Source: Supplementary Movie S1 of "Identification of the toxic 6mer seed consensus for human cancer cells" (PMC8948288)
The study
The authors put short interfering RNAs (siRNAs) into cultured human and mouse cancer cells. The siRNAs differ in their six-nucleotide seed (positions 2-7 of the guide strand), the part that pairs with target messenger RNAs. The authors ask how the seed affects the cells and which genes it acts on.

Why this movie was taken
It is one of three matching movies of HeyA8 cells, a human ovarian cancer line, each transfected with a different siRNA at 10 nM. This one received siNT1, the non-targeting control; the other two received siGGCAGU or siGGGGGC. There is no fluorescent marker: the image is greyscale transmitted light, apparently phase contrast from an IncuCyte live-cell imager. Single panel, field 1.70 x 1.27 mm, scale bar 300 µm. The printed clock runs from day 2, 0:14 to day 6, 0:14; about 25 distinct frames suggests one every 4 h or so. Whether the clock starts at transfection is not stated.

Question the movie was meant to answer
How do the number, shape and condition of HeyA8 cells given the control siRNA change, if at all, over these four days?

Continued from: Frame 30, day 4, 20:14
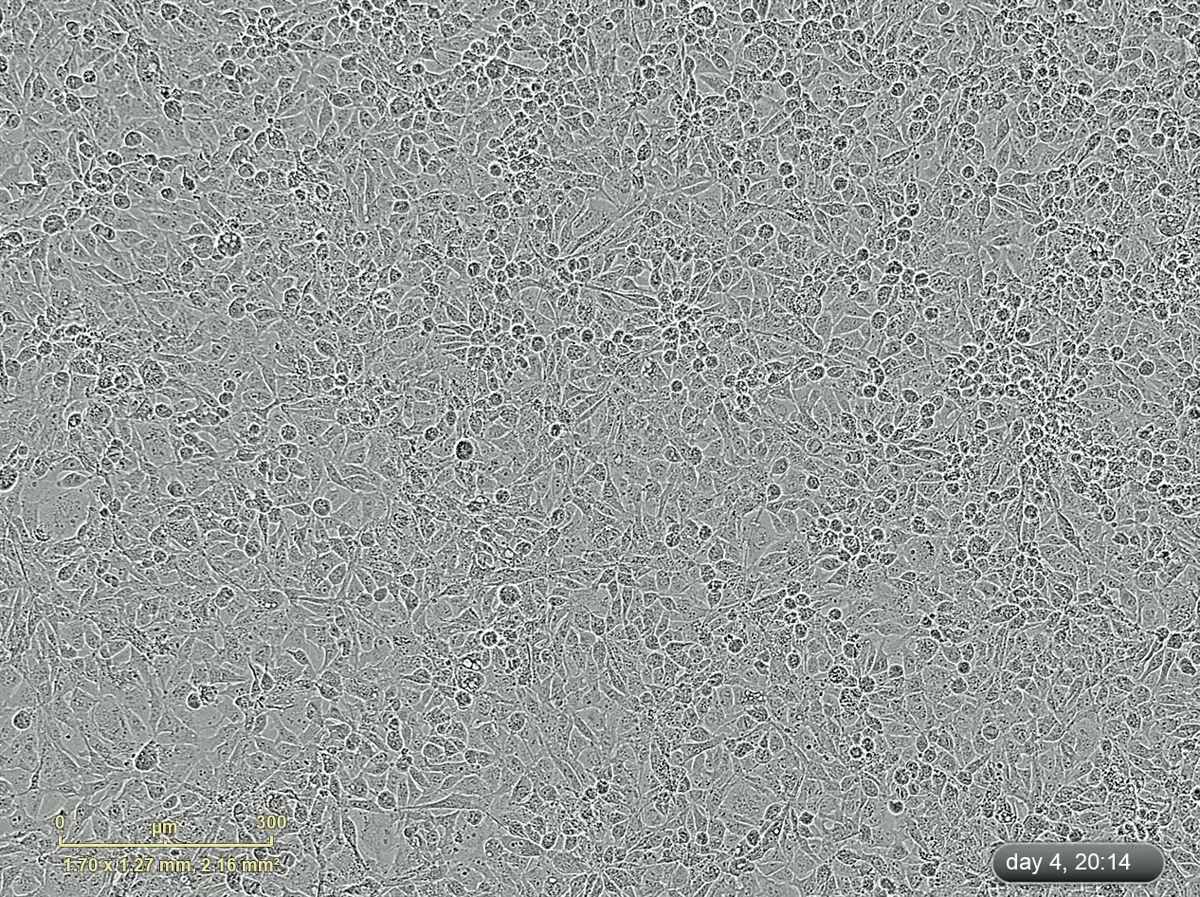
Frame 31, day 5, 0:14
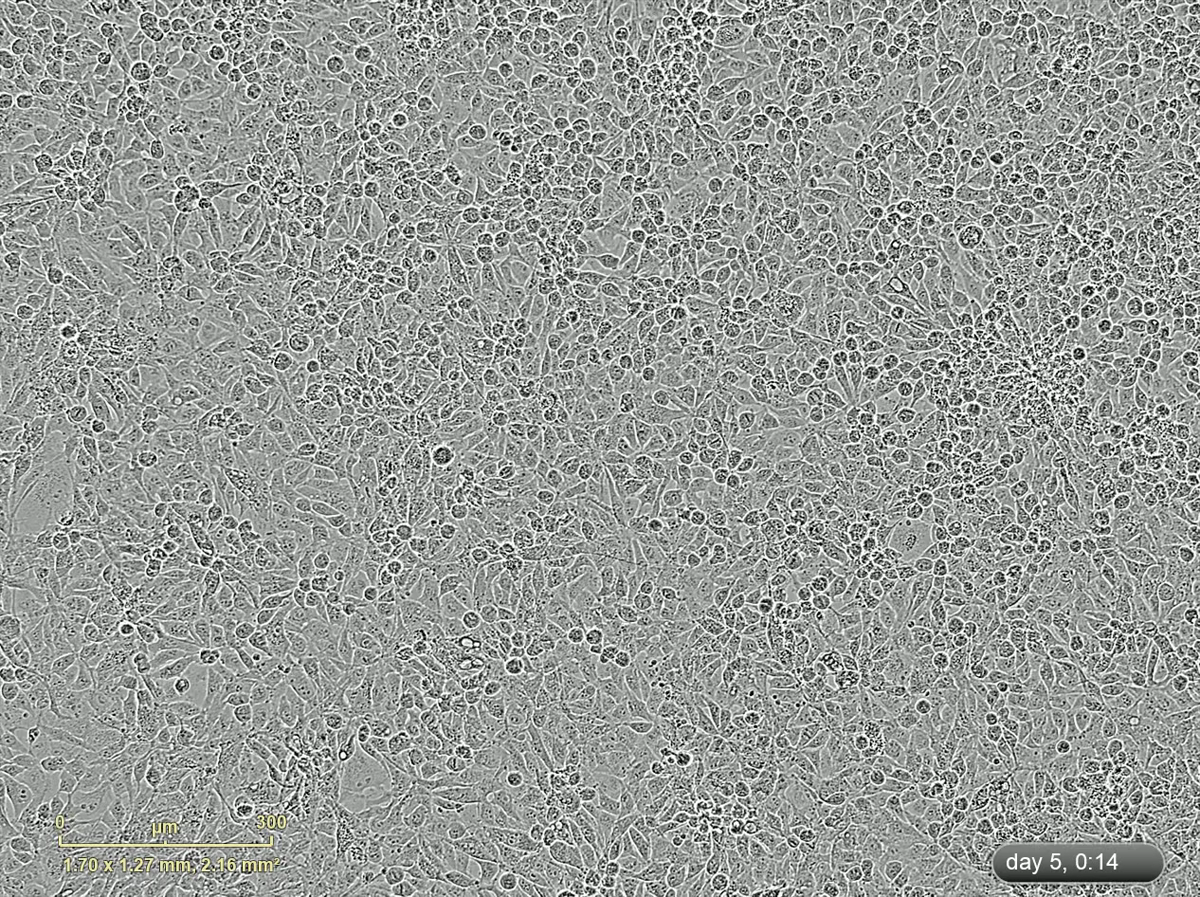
The control cells are drawing their heap together into a compact mound. In the denser half, the irregular ridge has become a rounded, granular, multilayered mass within 4 h, with elongated neighbours now radiating from it on several sides. The heap has therefore persisted and reorganised instead of scattering, probably because cell-cell adhesion and actomyosin contraction pull inward while crowding pushes cells upward. Trapped dying cells may add to its granularity, which phase contrast cannot resolve.

Smaller gatherings remain short-lived: the central cluster and the rosette above the ridge have loosened, while new heaps have appeared at the top and bottom of the sheet and a small fan of cells converges left of the mound.

Round cells are still more abundant, and several near the mound carry metaphase-like bars, so division persists despite crowding. The giant cell below and left of the mound remains spread, with a clear margin. Vacuolated cells stay scattered, without widespread loss.

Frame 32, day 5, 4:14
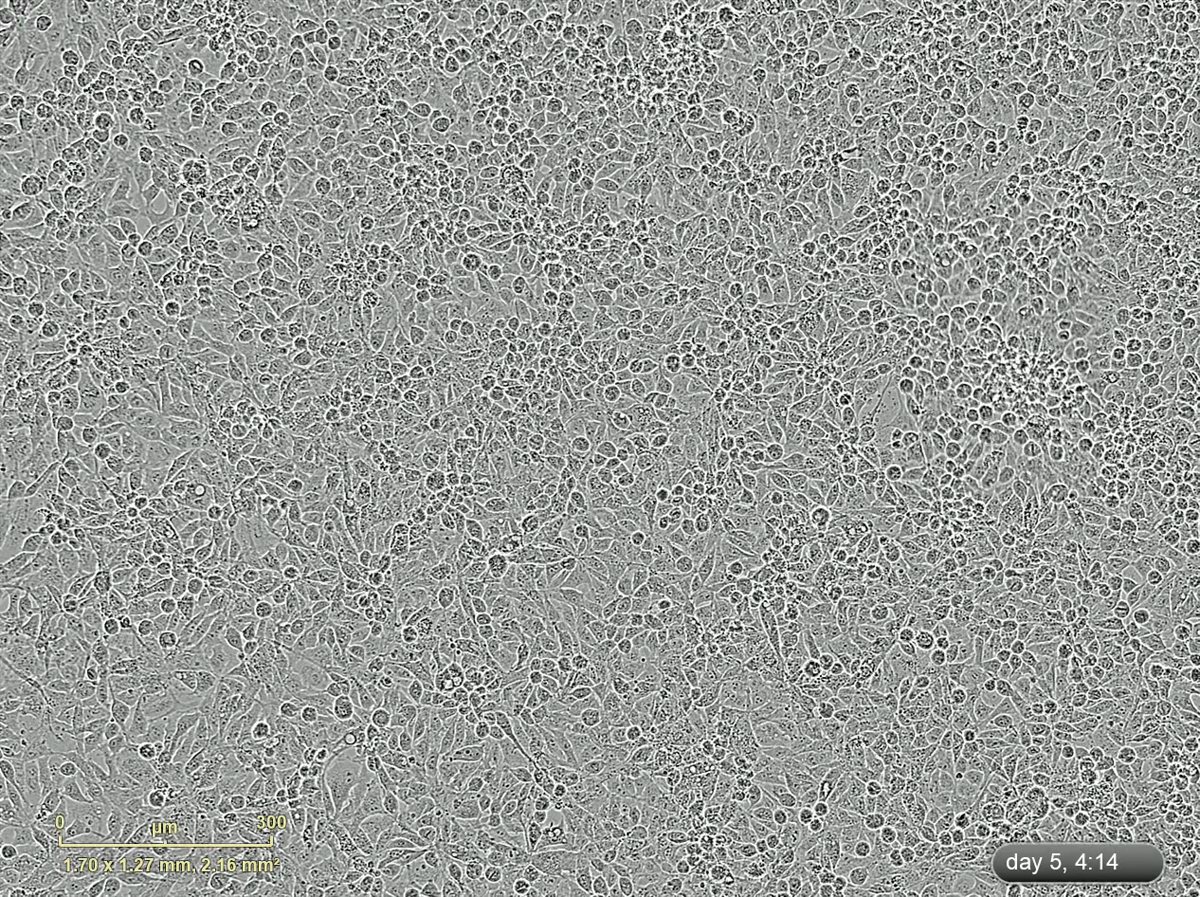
The control cells' mound is tightening and apparently rising out of the flat sheet. Over 4 h it has stayed in place while its granular core became more compact, and many of the elongated cells that radiated from it have given way to a collar of round and cobblestone-shaped cells. Cells above the mound now look soft-edged, probably because they lie above the focal plane, on other cells or in a sheet partly lifted by contraction; focus drift alone would not stay so local.

The heap at the top of the sheet has also persisted and broadened, so not every smaller gathering is short-lived. New rosettes have formed left of the mound and near the opposite edge, suggesting more points of inward pull. The giant cell below and left of the mound is no longer distinct, perhaps overgrown or retracted.

A few metaphase-like bars show that division continues. Nothing suggests widespread death, though losses inside the heaps cannot be judged.

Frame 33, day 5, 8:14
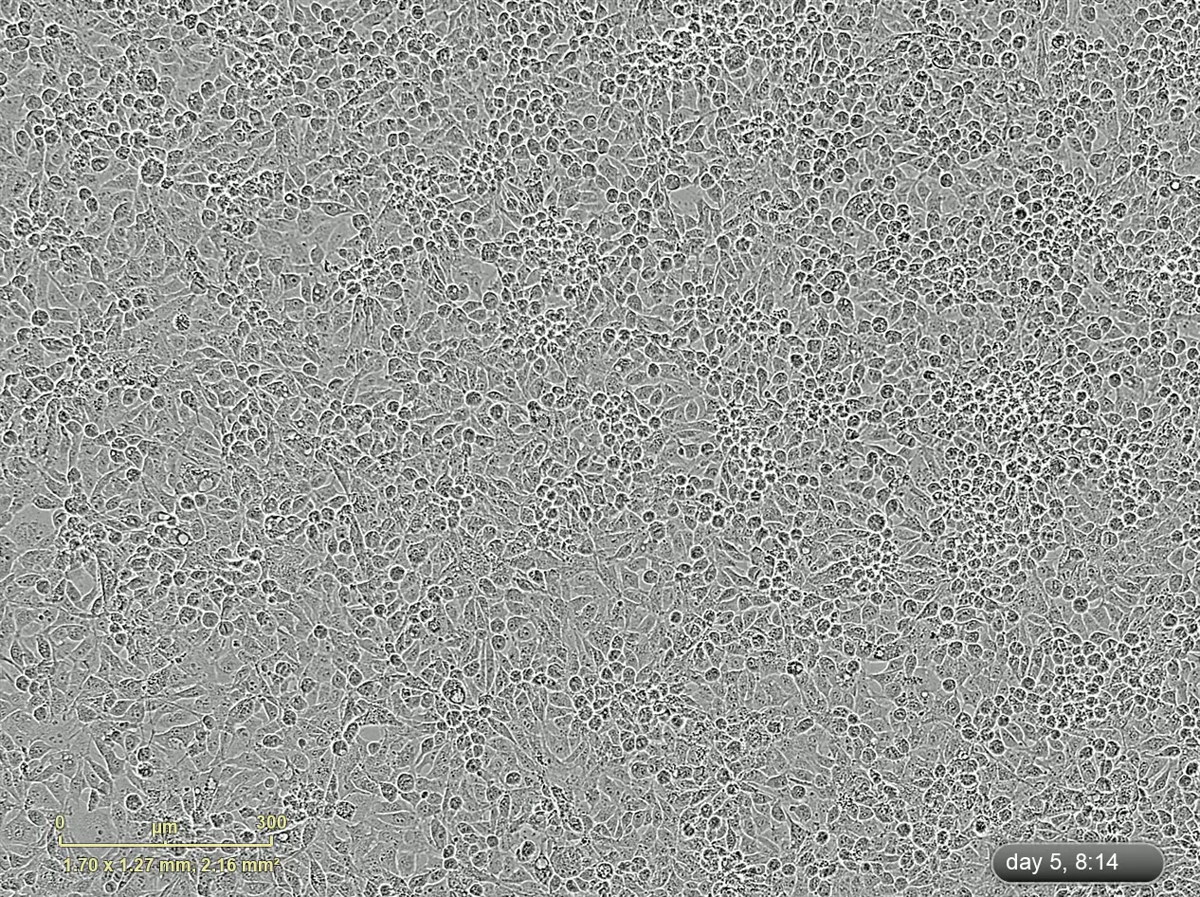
The control cells' mound has loosened and spread instead of continuing to contract. Its compact core and cobblestone collar have given way within 4 h to a wider, patchy field of overlapping round and granular cells extending downward. The cells above it, soft-edged 4 h ago, are sharp again, so if part of the sheet had lifted out of focus it has settled back. Probably the inward pull relaxed or cell contacts gave way, while crowding still kept cells from spreading.

Round cells are also gathering elsewhere into many grape-like groups across the centre, and the top heap persists, so piling up is now widespread. The thin, clear area left of the mound has been filled by smaller cells.

Several cells near the mound carry metaphase-like bars, so division continues, though most clustered cells lack them and are probably just crowded. No large cleared areas suggest widespread death.

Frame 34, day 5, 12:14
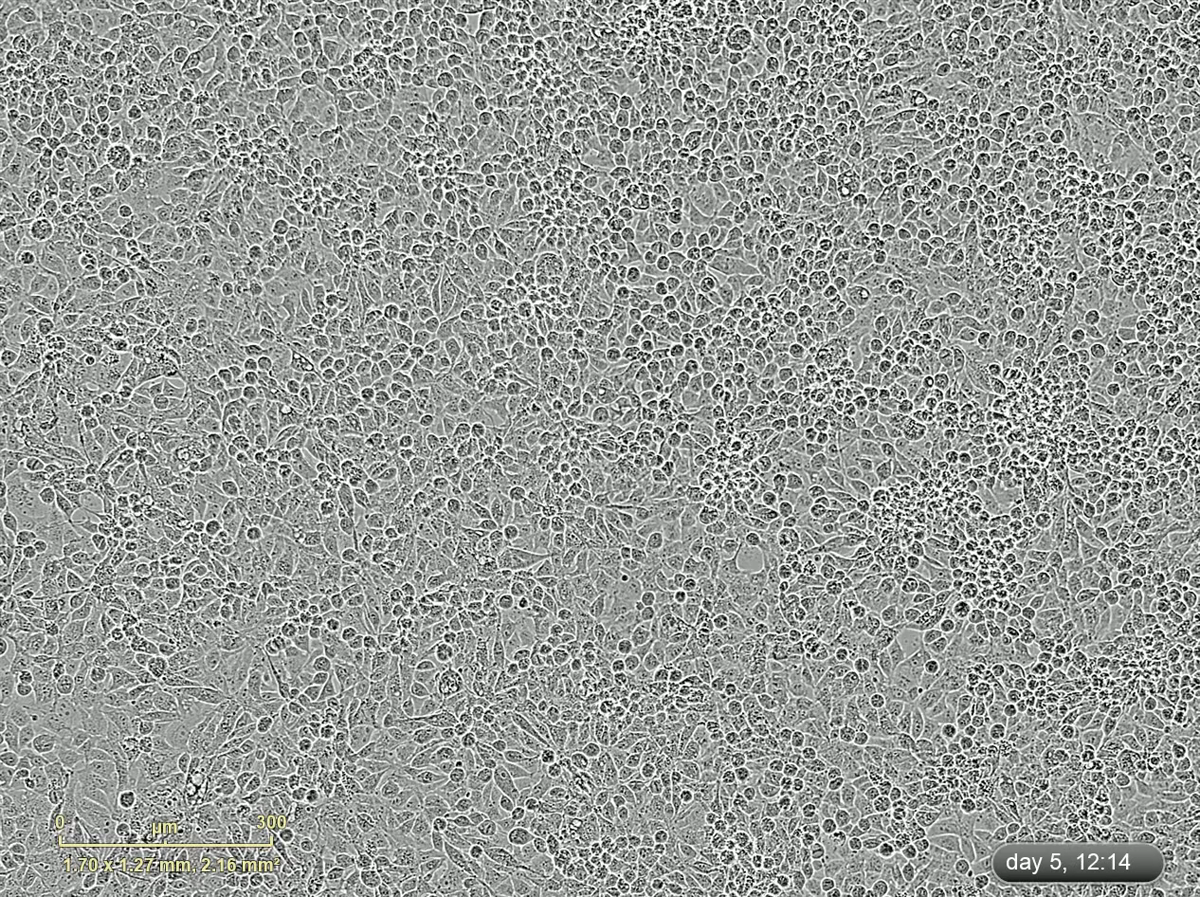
The control cells are redistributing their heap rather than simply enlarging it. Within 4 h the broad, patchy mound has resolved into two denser granular heaps, one near its old core and one below and to the left. Flatter cells and a smooth patch rimmed by round cells lie between them. Probably contractile groups are pulling toward separate centres, thinning the layer in between. A few other smooth, sharp-edged patches have appeared nearby. These could be small openings in the sheet or thin lamellae of flat cells, and phase contrast cannot settle which.

The clusters of round cells across the centre persist near their earlier places, as do the top heap and one rosette left of the mound, so piling up is becoming a standing feature of the sheet even as individual heaps change shape.

A few bar-like metaphases remain near the heaps, so division continues. On the sparser side, one very large granular round cell, with a small dark body against it, seems to have stayed rounded in nearly the same place for about 12 h. That is too long for ordinary mitosis and suggests a stalled polyploid mitosis or slow death. Single cells with bright vacuoles are also probably stressed or dying, but the sheet remains dense, with no broad loss.

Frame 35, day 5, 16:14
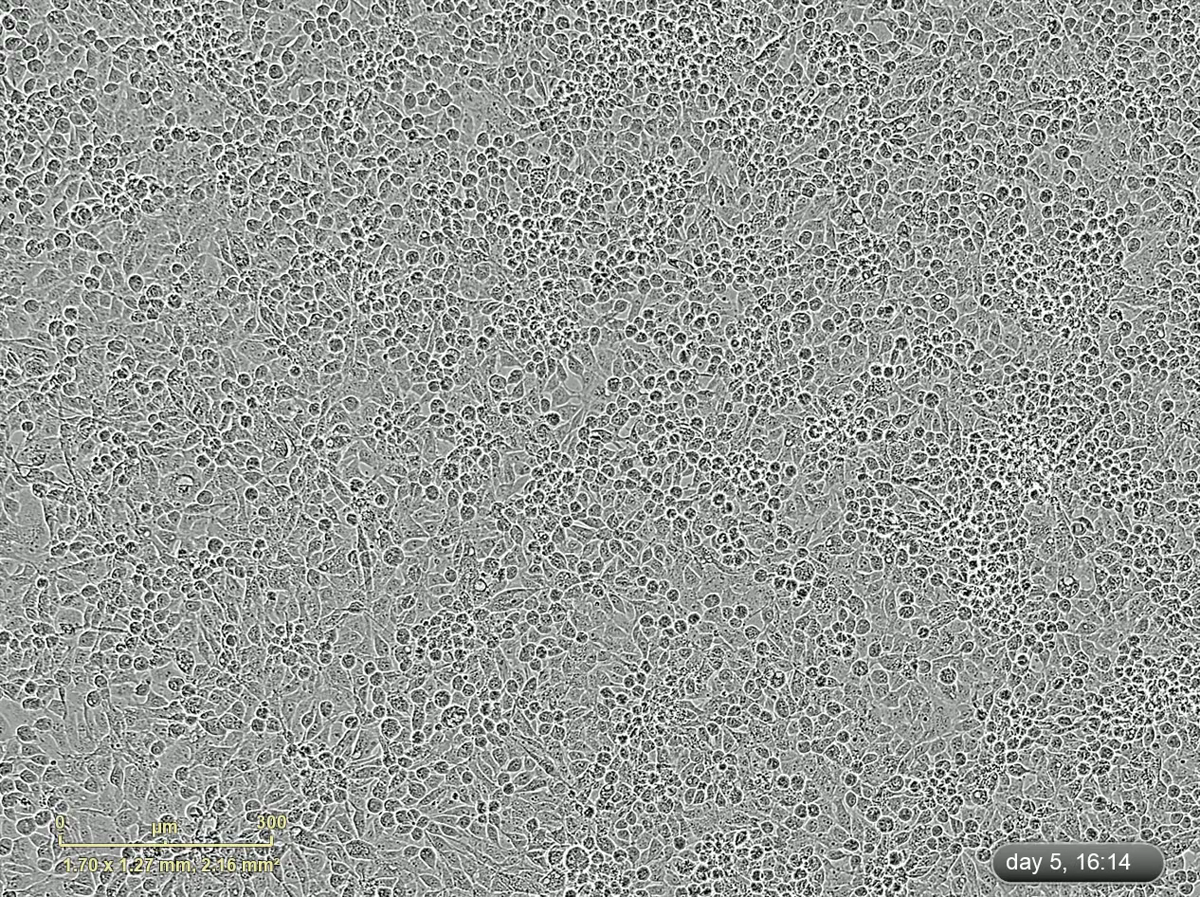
The control cells are bringing their two heaps back into one connected ridge, so the split seen 4 h ago was temporary. The lower-left heap has largely opened into separate round and spindle-shaped cells, while cells below the old core have gathered into a tight knot with elongated neighbours converging on it. The upper heap persists slightly lower. Probably contractile pull has shifted to a new centre as cells exchange contacts, rather than the heap steadily growing.

Crowded cells have filled the smooth patch between the heaps, and the sharp-edged patches to the left and below are also gone. Such quick closure fits small openings being covered by migrating neighbours, though retracting or overgrown lamellae remain possible. Heaps at the top and lower right persist, and another loose cluster has formed above the ridge.

Tight pairs of round cells suggest that division continues. A few large vacuolated cells beside the ridge are probably stressed or dying, without wider loss.

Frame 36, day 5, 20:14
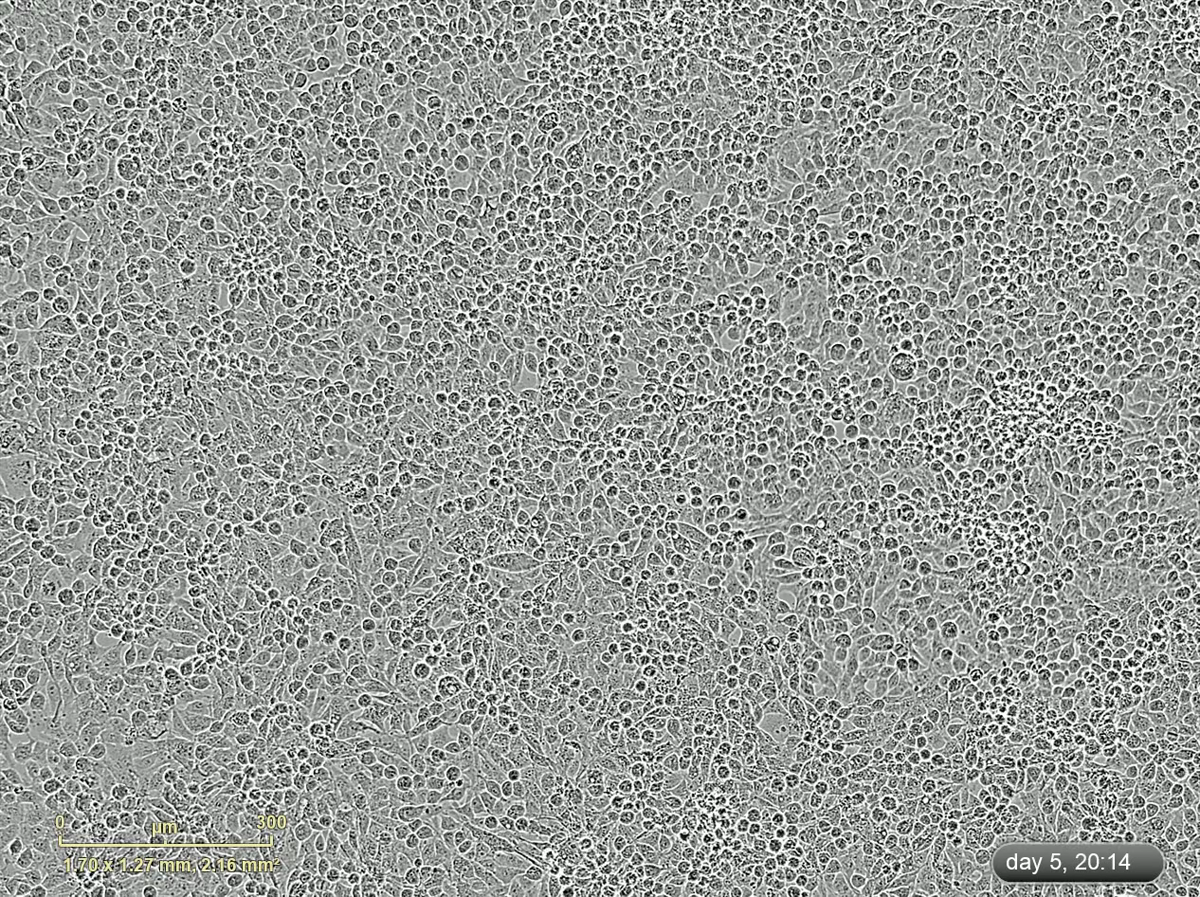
The control cells are parting the ridge again, so it joined up only briefly. Over 4 h the upper heap has become a compact granular mass, back near the place of the earlier mound, while the knot below it has lost most of its converging spindle cells and loosened into overlapping round cells. Flatter and cobblestone cells lie between them. The main heap thus keeps its site while its outline tightens and relaxes, which fits shifting contractile pull among weakly held cells on a spot that stays crowded. Cells above the mass look slightly soft-edged again, so part of the sheet may be lifting there once more.

The lower-right heap persists, and a granular heap has built up at the bottom edge. Left of the ridge, elongated cells now fan around a small new knot. Smooth patches have reappeared nearby: one is empty and probably a small opening, while another contains dark spots like nucleoli, suggesting a thin, flat cell. Both earlier readings may therefore apply.

A few bar-like metaphases show continuing division. The vacuolated cells beside the ridge are no longer recognisable, perhaps lost or displaced. A very large granular round cell above it may be polyploid or dying, but the sheet remains dense.

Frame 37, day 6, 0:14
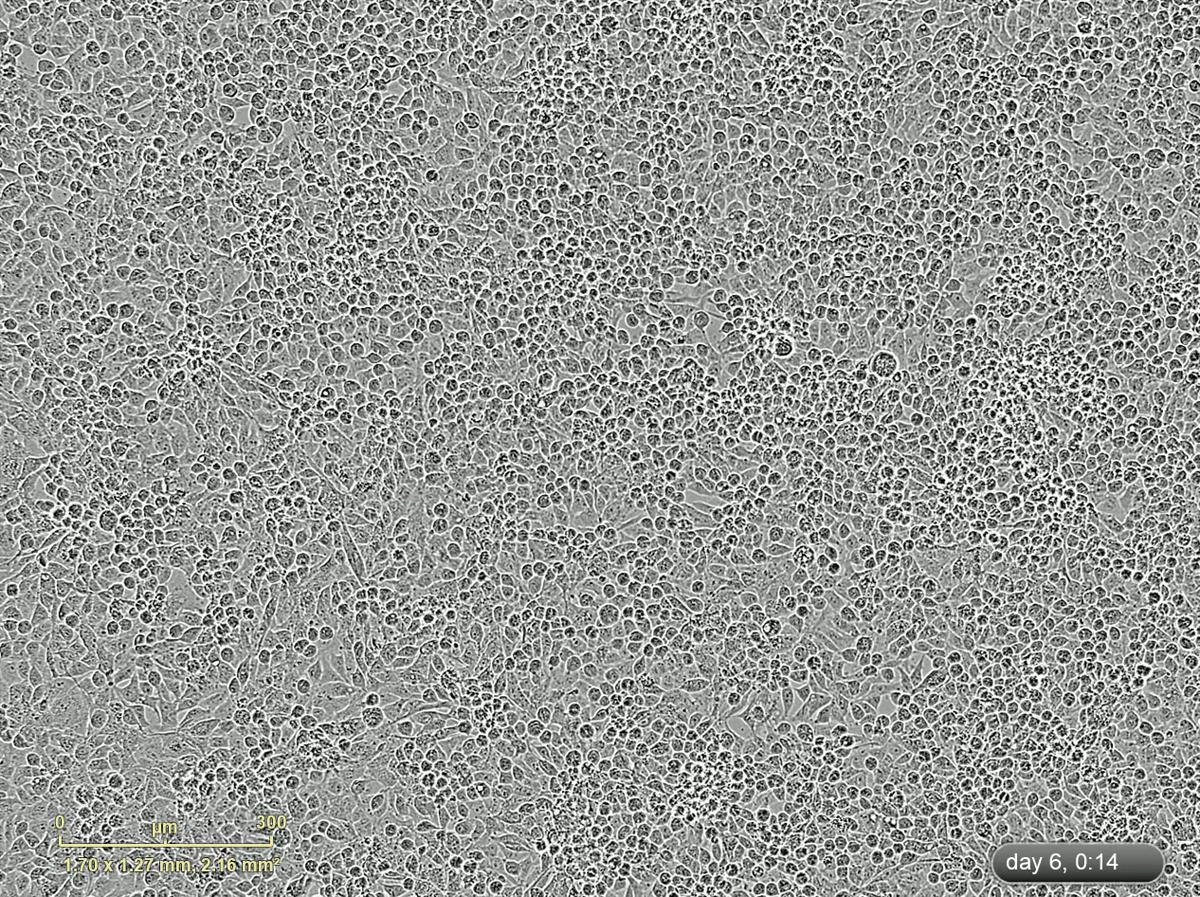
The control cells end the series as a dense, mobile, partly multilayered sheet, with heaps still changing shape. The compact upper heap and the knot below it have loosened within 4 h into a broader, curved band of round and granular cells. Even so, the main heap has remained the most persistent in the field, staying within about 100 µm of one spot since it formed more than a day ago. The fan to its left has dispersed, while a new heap has formed above and left of the band, and spindle cells radiate from a rosette on the sparser side. The bottom heap has persisted and broadened. Shifting contractile pull under crowding remains the likely cause, probably strongest where cells are densest.

Angular, empty gaps between spindle cells below and left of the band support small openings, while a smooth patch beside it looks more like a thin cell. The very large granular round cell is still rounded, making ordinary brief mitosis unlikely; delayed polyploid mitosis or death remains possible.

Over four days, control cells grew from about 400, subconfluent, to over 3,000 resolvable outlines without widespread visible death. Late division rates remain uncertain because crowding also rounds cells and stacked cells cannot be counted.

